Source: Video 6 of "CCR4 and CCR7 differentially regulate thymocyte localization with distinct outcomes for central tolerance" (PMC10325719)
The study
The authors sort mouse thymocytes at successive stages after positive selection, from wild-type mice or mice lacking the chemokine receptors CCR4, CCR7 or both, and use two-photon imaging to follow them in living thymic slices.

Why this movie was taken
It belongs to a set comparing genotypes at different stages. Here the cells are CD4 single-positive semi-mature (CD4SP SM) thymocytes. Wild-type cells are red (CMTPX dye) and Ccr4−/− cells are blue (Indo-1 AM dye), placed together in the same slice. The slice is from a pCX-EGFP mouse, which expresses EGFP ubiquitously (green); cortex and medulla are told apart by stromal morphology and EGFP intensity, and are labelled, with the medulla outlined. Both panels show the same maximum intensity projection through 40 µm: left without tracks, right with cell tracks coloured by elapsed imaging time. Images were taken every 15 s for 15 min, 1–4 h after the cells entered the slice. A scale bar is at lower left.

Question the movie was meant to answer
How do wild-type and Ccr4−/− CD4SP SM cells move, and how are they distributed between cortex and medulla?

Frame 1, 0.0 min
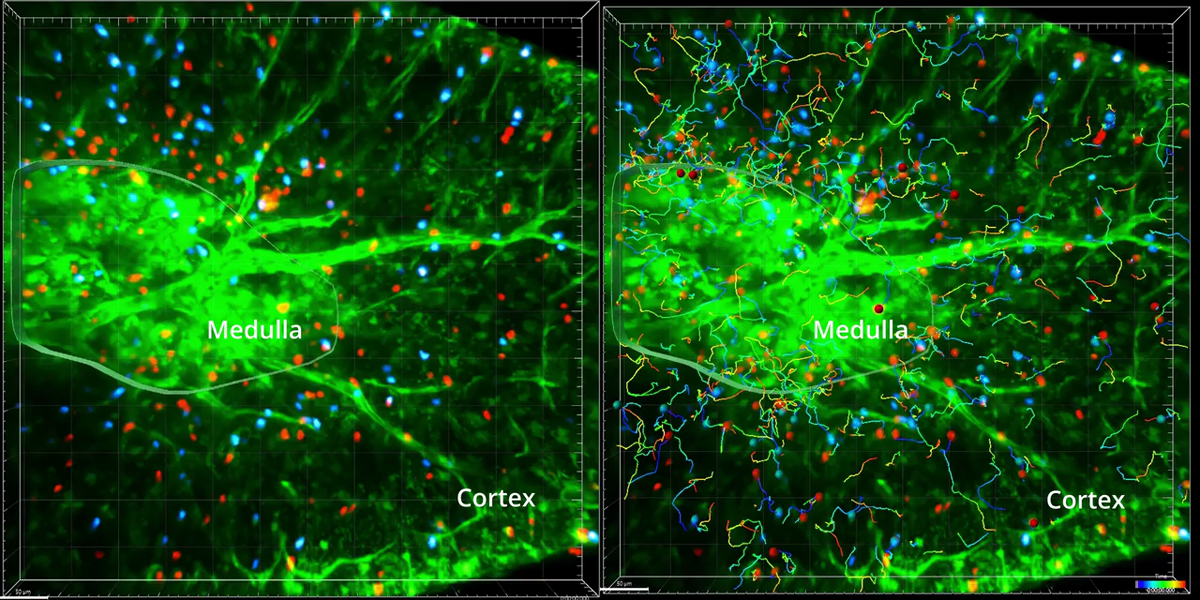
Developing T cells are searching a living thymic slice in which the EGFP stroma marks two compartments. The medulla is a dense, bright mesh, probably of epithelial and dendritic cells, and the darker cortex has sparser stroma. Thick branching strands running from the medulla into the cortex are probably vessels and their perivascular tissue.

From other work, positively selected thymocytes gain chemokine receptors that draw them into the medulla, where they meet self-antigens and are tested for tolerance. CCR4 senses CCL17 and CCL22, made by medullary dendritic cells and, among epithelial cells, mostly by mature medullary epithelium; CCR7 senses CCL19 and CCL21 (PMC4528182, PMC4105241). CCR4 is reported to be highest around the CD4SP semi-mature stage (PMC6053179), when some CD69+ CD4SP cells are still CCR7-negative or low (PMC4105241). Semi-mature cells may therefore have only partial cover from CCR7, so the test is whether losing CCR4 alone changes their entry or movement. Published work disagrees: one group found normal medullary access without CCR4 (PMC4105241), another that CCR4 contributes to entry (PMC6053179).

After 1–4 h in the slice, CMTPX-labelled wild-type and Indo-1-labelled Ccr4−/− cells both occupy both compartments, and both are densest in the cortex within about 50 µm of the medulla. Neither genotype is obviously excluded from the medulla, though bright EGFP and the 40 µm projection make counting there uncertain. The tracks, apparently already drawn for the whole recording, wind and turn in cortex and near the border, suggesting active crawling rather than drift.

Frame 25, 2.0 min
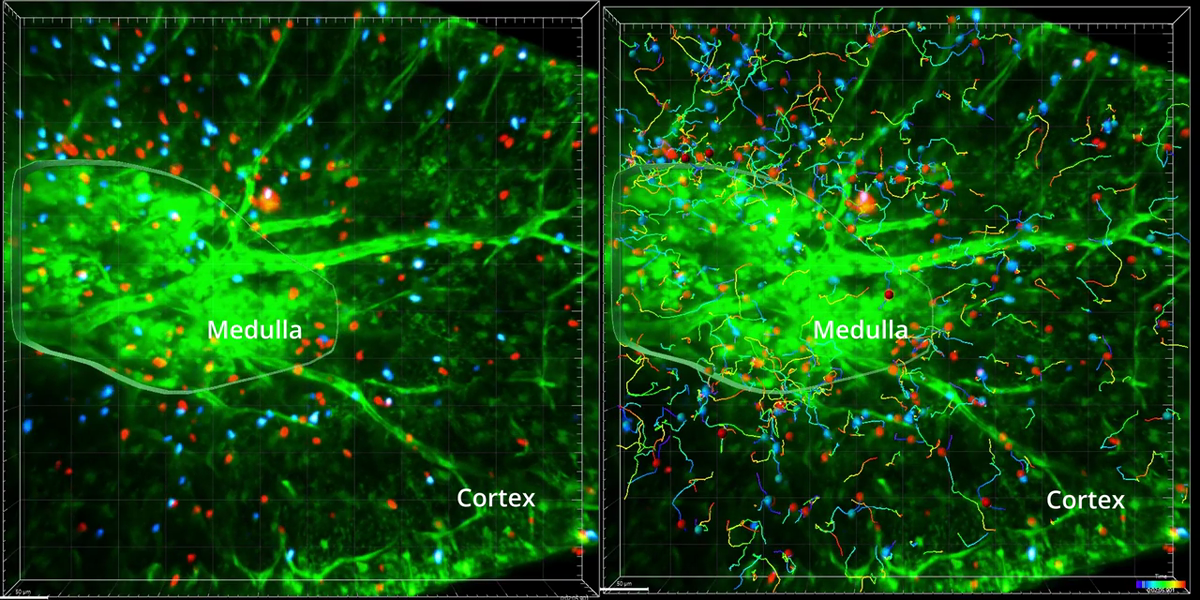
Both genotypes are crawling, each cell on its own heading. Over two minutes, wild-type and Ccr4−/− cells rearrange around the medulla while the EGFP stroma and its branching strands hold still, so the movement comes from the cells rather than the slice. Positions shift by small steps and cell outlines alternate between rounded and elongated, as expected of actin-driven amoeboid migration through gaps in the stroma.

Along the upper medullary border, wild-type cells lie close to the edge, about ten within 25 µm against about three Ccr4−/− cells, while similar numbers of each lie 25–50 µm out. That could reflect weaker attraction without CCR4, but knockout cells are also present inside the medulla, and this one border is too little to establish a difference. Traffic here is not one-way: a wild-type cell that starts on a compact, EGFP-bright body just inside the border crawls out over the outline into the cortex within the first minute.

The large CMTPX-bright body beside a strand at the border barely moves; it is probably a cell clump or a macrophage holding dyed debris, not a migrating thymocyte. A Ccr4−/− cell creeps across it.

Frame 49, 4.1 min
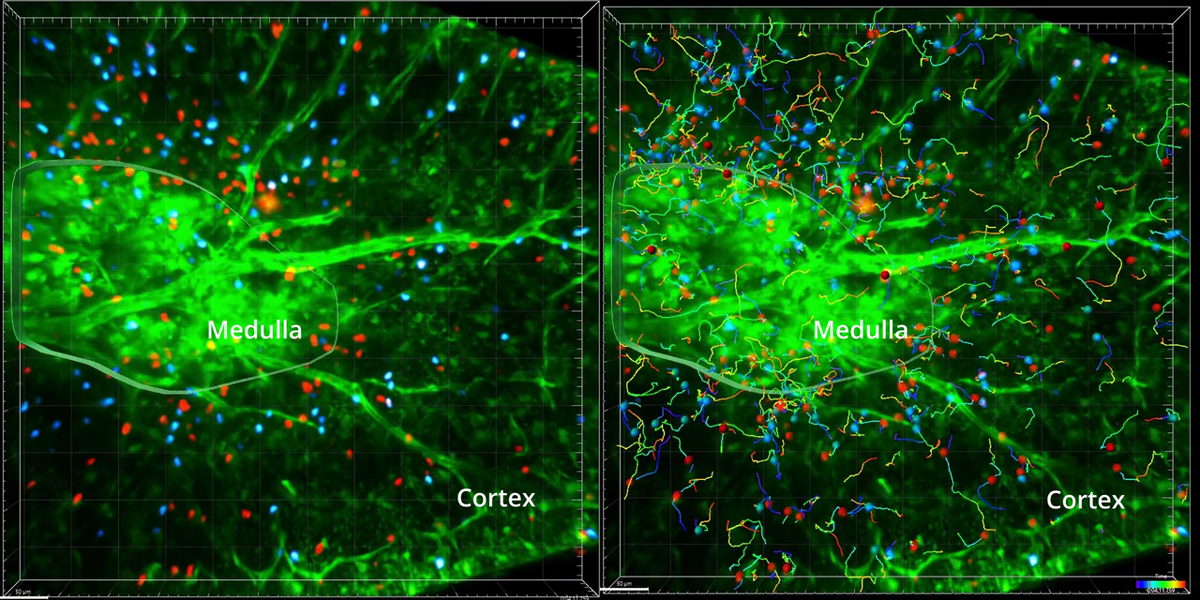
Wild-type cells are slipping across the medullary border, although neither population shifts as a whole between compartments. At the upper border, two wild-type cells that begin on the cortical side pass the outline and lie on its medullary side by the end, a few cell lengths from the compact EGFP-bright body. The projection leaves their depth uncertain, but this is how entry would look. Some Ccr4−/− cells are also close to this edge, so the separation suggested earlier is incomplete.

Inside the medulla, a wild-type cell advances about 23 µm toward the thick stromal strand in two minutes and reaches its edge, where a smaller wild-type cell already lies. Meanwhile, a Ccr4−/− cell in the bright mesh near the upper border hardly moves; a wild-type cell touches it from the start of the interval, and a second joins about a minute later.

This mixture of travelling and pausing fits medullary scanning, in which cells crawl between antigen-presenting cells and slow on contact. The presenting cells cannot be identified here, so arrest on one is only a guess, and these few cells cannot show that CCR4 sets speed.

The CMTPX-bright body still stays put, and the Ccr4−/− cell that lay on it moves off its edge. The body also carries some EGFP, which favours a debris-laden host phagocyte over a clump of added cells.

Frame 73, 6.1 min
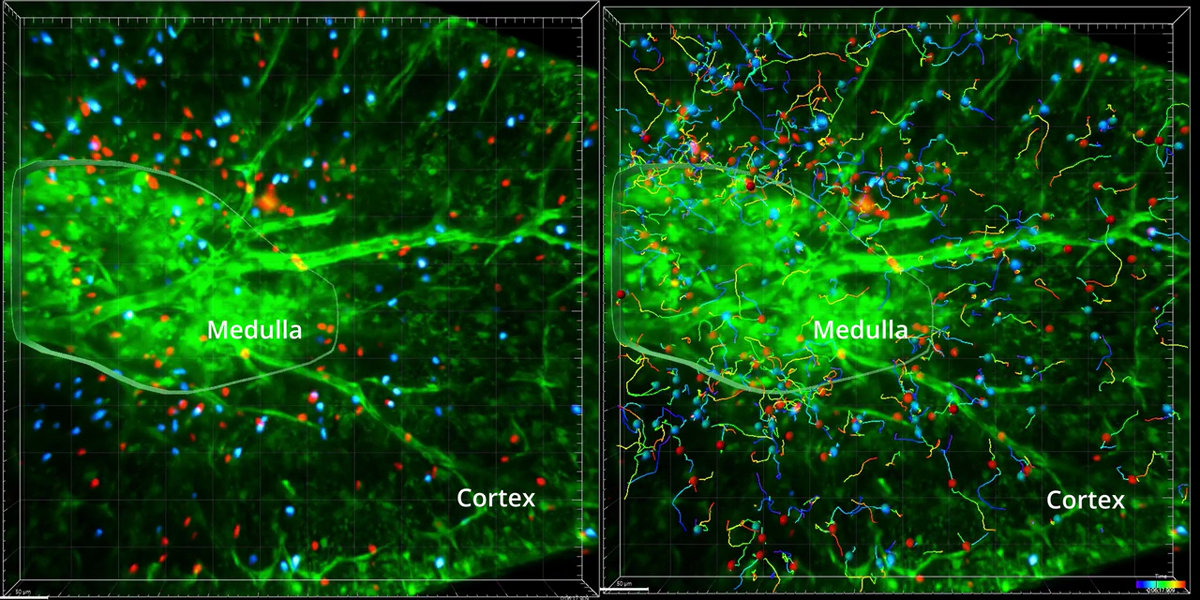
Thymocytes of both genotypes are alternating between crawling and dwelling, without visible bulk entry into or exit from the medulla. At the medulla's edge, the wild-type cell followed earlier meets the smaller wild-type cell on the thick strand and stays overlapped with it for about a minute and a half. It then stretches obliquely across the strand, leaving the smaller cell at the near edge, so it is crossing over or under the strand rather than following it. Exit into a vessel is unlikely: in other work, CCR4+ thymocytes lacked transcripts for the egress receptor S1pr1 (PMC4105241).

Just inside the upper border, a wild-type cell settles on the compact EGFP-bright body by about 5 min. One of the wild-type cells that had just crossed the outline reaches the body's flank half a minute later, while a Ccr4−/− cell rests against its base. If the body is a presenting cell, several thymocytes are examining it together.

Deeper in the medulla, a few Ccr4−/− cells barely move. The one in the upper mesh is joined by a second Ccr4−/− cell, while its wild-type neighbours slip a few micrometres away. Dwelling is therefore seen in both genotypes, and these few cells do not show that CCR4 changes its duration. Ccr4−/− cells remain within the medulla as well as in cortex, consistent with CCR7 or other cues supporting their localization.

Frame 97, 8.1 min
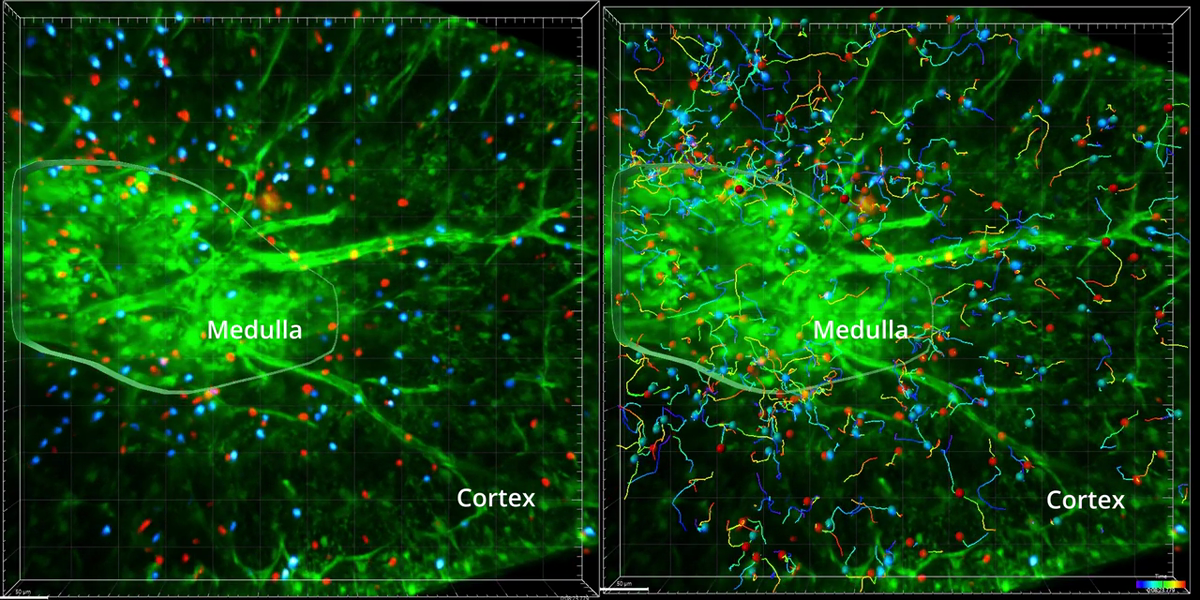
Wild-type and Ccr4−/− cells continue local searching, and neither population visibly redistributes between compartments. Just inside the upper medullary border, two wild-type cells stay against the compact, EGFP-bright body through the interval. One overlaps it again early on and then slides to its side, while the other moves round to its lower flank beside the Ccr4−/− cell already resting there. Contact lasting minutes would fit thymocytes scanning a dendritic cell, though stacking in depth could look the same. At the end, a second Ccr4−/− cell has come from the cortex and lies on the medullary outline about one cell length from the body.

At the thick strand, the wild-type cell noted earlier parts from its smaller neighbour, which stays as a small, dim cell at the near edge, and then hardly moves on the strand. Crossing therefore includes a pause of more than a minute there.

Several Ccr4−/− cells within the medulla move less than about a cell length. Their retention shows that CCR4 is not strictly required to occupy this compartment; CCR7 probably contributes. Whether CCR4 changes speed cannot be told from these cells alone.

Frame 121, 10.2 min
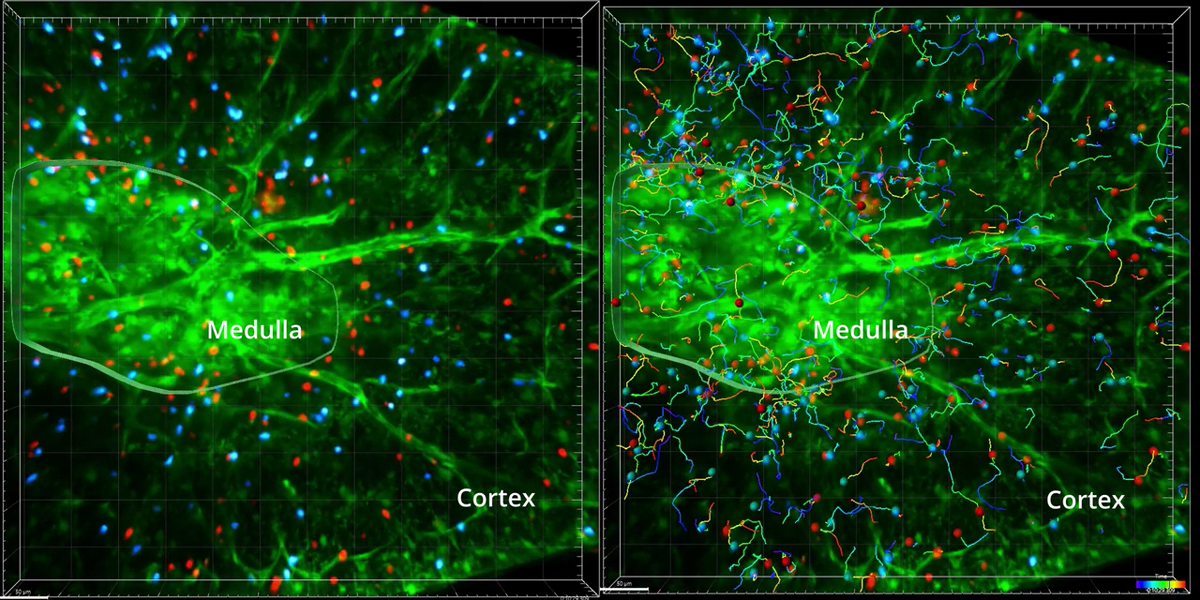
A Ccr4−/− thymocyte is entering the medulla at a spot that wild-type cells were using a minute before. It crosses the upper outline from the cortex early in the interval, comes to overlap the compact EGFP-bright body, and stops there within about a minute. Meanwhile the wild-type cells move from the body to its lower side. If the body is a dendritic cell, one presenting cell may be scanned by both genotypes, so neither this entry nor the contact required CCR4. Overlap in depth remains possible.

Nearby in the medulla, a wild-type and a Ccr4−/− cell stay side by side and overlap at the end, perhaps sharing another site. By contrast, a mixed pair in the cortex outside the border overlaps for about a minute and then separates, probably just passing.

Two Ccr4−/− cells deeper in the medulla barely move, while the wild-type cell at the thick strand creeps to its far edge and stretches there. Pausing occurs in both genotypes but looks commoner without CCR4: about half of the tracked medullary Ccr4−/− cells cover less than 2.5 µm per minute, against about a third of wild-type cells. With only about 20 knockout cells, this is suggestive. Neither population moves in bulk between cortex and medulla.

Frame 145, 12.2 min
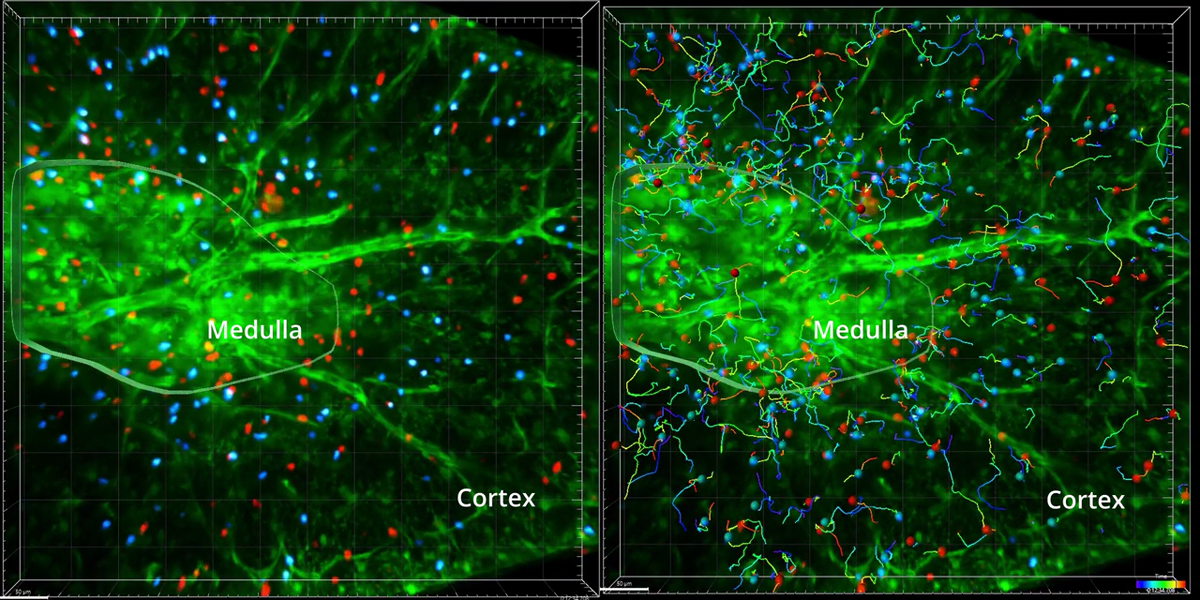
Thymocytes keep combining travel with dwelling, and neither genotype visibly redistributes between compartments. A wild-type cell deep in the medulla advances steadily across the dense stroma by roughly 30 µm in two minutes. That is about 15 µm/min, within the 12–16 µm/min reported for positively selected thymocytes (PMC4528182). Over the same time, two Ccr4−/− cells near the central strand barely move. The contrast extends beyond these cells: tracked medullary cells are displaced by about 6 µm in a minute if wild-type and 3 µm if Ccr4−/−. One slice and one dye pairing cannot assign this to CCR4, but it fits slower searching.

The Ccr4−/− cell stays on the compact EGFP-bright body near the upper border, fitting prolonged contact with a presenting cell. The mixed pair in the upper medulla stays attached while drifting toward the border, so it is a lasting association rather than a brief touch. The wild-type cell at the thick strand leaves its far edge and comes to rest just on the cortical side of the outline.

At the medulla's tip, a wild-type cell approaches from the cortex, comes to lie on the outline and stretches along it. It could be crossing or skirting the border, and the projection cannot tell which.

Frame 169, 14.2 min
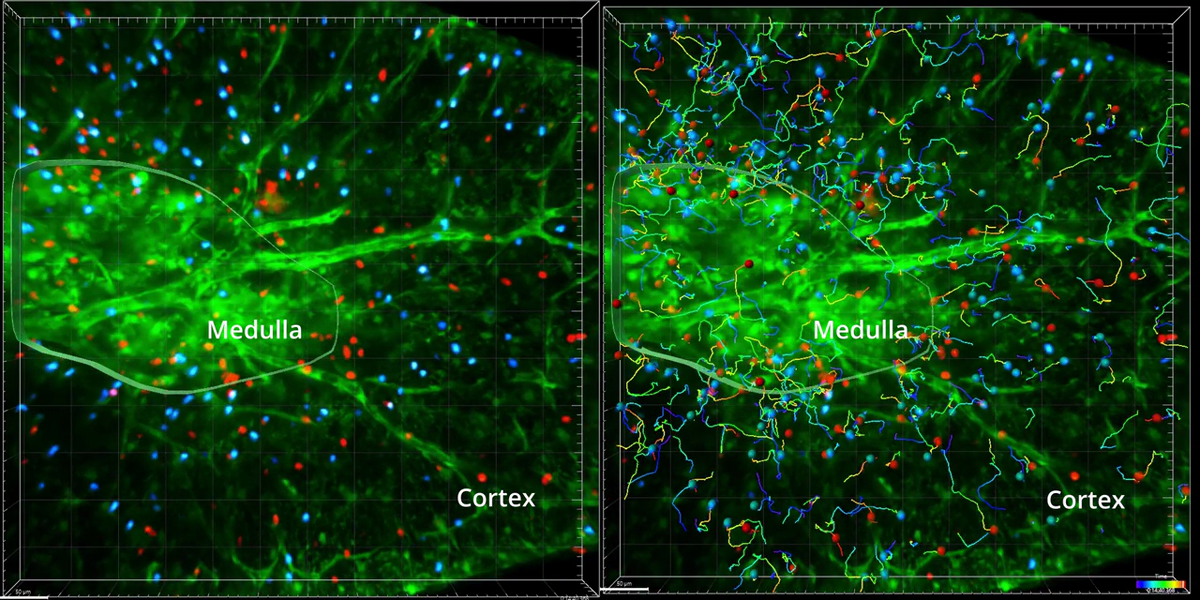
Thymocytes are still alternating between stops and runs, and both genotypes remain in both compartments. The wild-type cell that was advancing through the deep medulla now holds still for about a minute, then moves on by roughly 15 µm. Speed therefore varies within one cell, so its earlier run cannot stand for its genotype.

Several wild-type cells converge on the lower medullary border, some from inside and at least one from the cortical side, and by the end they overlap just inside the outline. They may share a presenting cell or chemokine-rich niche, or only be stacked in depth. Ccr4−/− cells lie immediately outside the same stretch, one of them touching a wild-type cell. At the medulla's tip, the wild-type cell that had stretched along the outline moves off on the cortical side, where it came from, so it was skirting the border rather than entering.

The Ccr4−/− cell on the compact EGFP-bright body stays bright but slides to the body's medullary side, with a wild-type cell beside it, as if the contact is shifting rather than ending. Other Ccr4−/− cells stay in the medulla, so CCR4 is not needed for residence there, with CCR7 a likely support.

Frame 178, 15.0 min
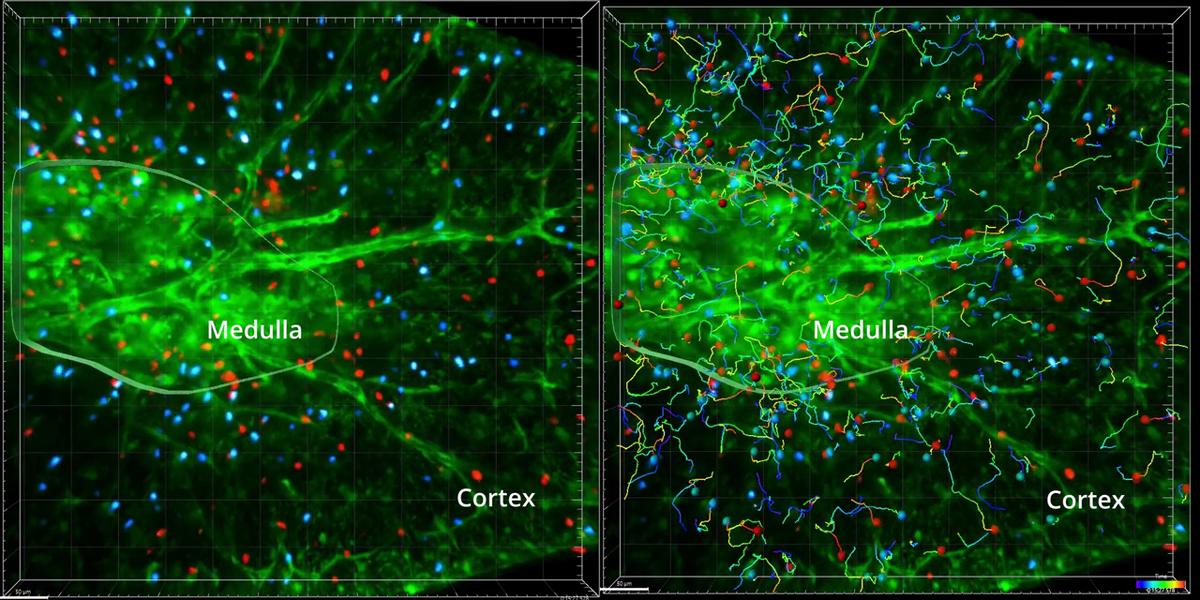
Wild-type and Ccr4−/− thymocytes end the recording still searching locally, with no visible net shift between cortex and medulla. Just outside the lower medullary border, a cell of each genotype stays in contact to the end, in a touch that has already lasted more than a minute. A second mixed pair nearby stays together, as do the wild-type group just inside the border and the mixed pair in the upper medulla. These may share stromal niches, though stacking in depth could contribute.

The Ccr4−/− cell remains at the edge of the compact EGFP-bright body, about six minutes after it arrived. Two Ccr4−/− cells near the central strand again hold position, perhaps under local adhesion or antigen-receptor stop signals.

Over 15 minutes, cells of both genotypes crawl, pause and occupy both compartments, and at least one Ccr4−/− cell entered, so CCR4 is not absolutely required for medullary residence or entry at this stage. It may still help. Per unit area, wild-type cells are roughly 1.2–1.8 times as dense in medulla as in cortex, whereas Ccr4−/− cells are about equally dense in both, or slightly sparser in the medulla late on. Ccr4−/− cells also move more slowly, about 4 against 6 µm displacement per minute in the medulla. CCR7 probably supports the remaining entry, but one slice cannot show that it suffices.

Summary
Semi-mature CD4SP thymocytes search a stable EGFP stroma by amoeboid crawling. Chemokine cues are thought to draw them into the medulla, where antigen-presenting cells test them for self-reactivity. At 0.0 min both genotypes already occupy both compartments and are densest in the cortex just outside the medulla. From 2.0 min cells move individually while the stromal strands hold position, so this is migration rather than slice movement. Cells cross the border singly and both ways: a wild-type cell leaves within the first minute, two wild-type cells enter by about 4 min, and a Ccr4−/− cell enters at 8–9 min. Cells alternate travel with dwelling: a wild-type cell reaches the thick strand at about 4 min, crosses it slowly and leaves by 11 min, while several Ccr4−/− cells barely move. Wild-type cells (about 5–8 min) and then the entering Ccr4−/− cell (to 15 min) occupy a compact EGFP-bright body inside the upper border, probably a presenting cell. Around 12 min one wild-type cell crosses deep medulla at roughly 15 µm/min, then pauses and resumes. By 14–15 min several wild-type cells gather at the lower border. No bulk transfer between compartments is visible.

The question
Partly answered. Both genotypes crawl with turns and pauses and occupy cortex and medulla throughout, so CCR4 is not absolutely required for entry or residence. Distribution differs modestly: per unit area, wild-type cells are about 1.2–1.8 times as dense in medulla as in cortex, whereas Ccr4−/− cells fall from about 1.1 to 0.8. Motility differs too: mean displacement in a minute is about 6 µm for wild-type and 4 µm for Ccr4−/− cells in the medulla, and 5.7 against 4.5 µm in the cortex. The same dye pairing showed no faster wild-type movement in companion recordings of DP CD3loCD69+ cells, nor a clear difference within the medulla among CD4SP M1+M2 cells, so dye alone is an unlikely cause. Together this suggests that CCR4 helps semi-mature cells accumulate in the medulla and move, with CCR7 a probable partial support. This is one slice in projection, and Ccr4−/− cells slow further in cortex during the recording, so Indo-1 or imaging damage is not excluded. Replicate slices with dye swaps and three-dimensional counts are needed.

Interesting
1. Both genotypes are densest in cortex within about 50 µm of the medulla throughout. At the upper border wild-type cells hug the edge more closely (about ten against three within 25 µm near 2 min, eight against four near 14 min). Chemokine or adhesion cues may hold cells there, or entry may be limiting, perhaps more so without CCR4. The clustering is clear, its cause uncertain. Test by mapping CCL17, CCL21 and CCL22, and measuring three-dimensional border crossings with each ligand blocked.

2. Cells of both genotypes use one EGFP-bright body near that border in turn, the Ccr4−/− cell for about six minutes, and a mixed pair nearby stays attached from about 7.5 min to the end. Shared presenting cells could reduce dependence on CCR4 for contact. Confidence is low because projection can mimic contact. Test with a CD11c reporter, single-plane analysis and calcium imaging, using Indo-1 ratios in cells of both genotypes.

3. The nearly immobile CMTPX-bright body beside a border strand carries some EGFP and loses about 40% of its CMTPX signal, most abruptly around 7 min, while wild-type cells lose roughly a quarter. Its EGFP falls more than that of nearby stroma too. It could be a host macrophage degrading engulfed thymocytes, but a slow change of depth could produce both losses, and its identity is a guess. Test with a macrophage reporter, a pH-sensitive dye and full three-dimensional intensity.

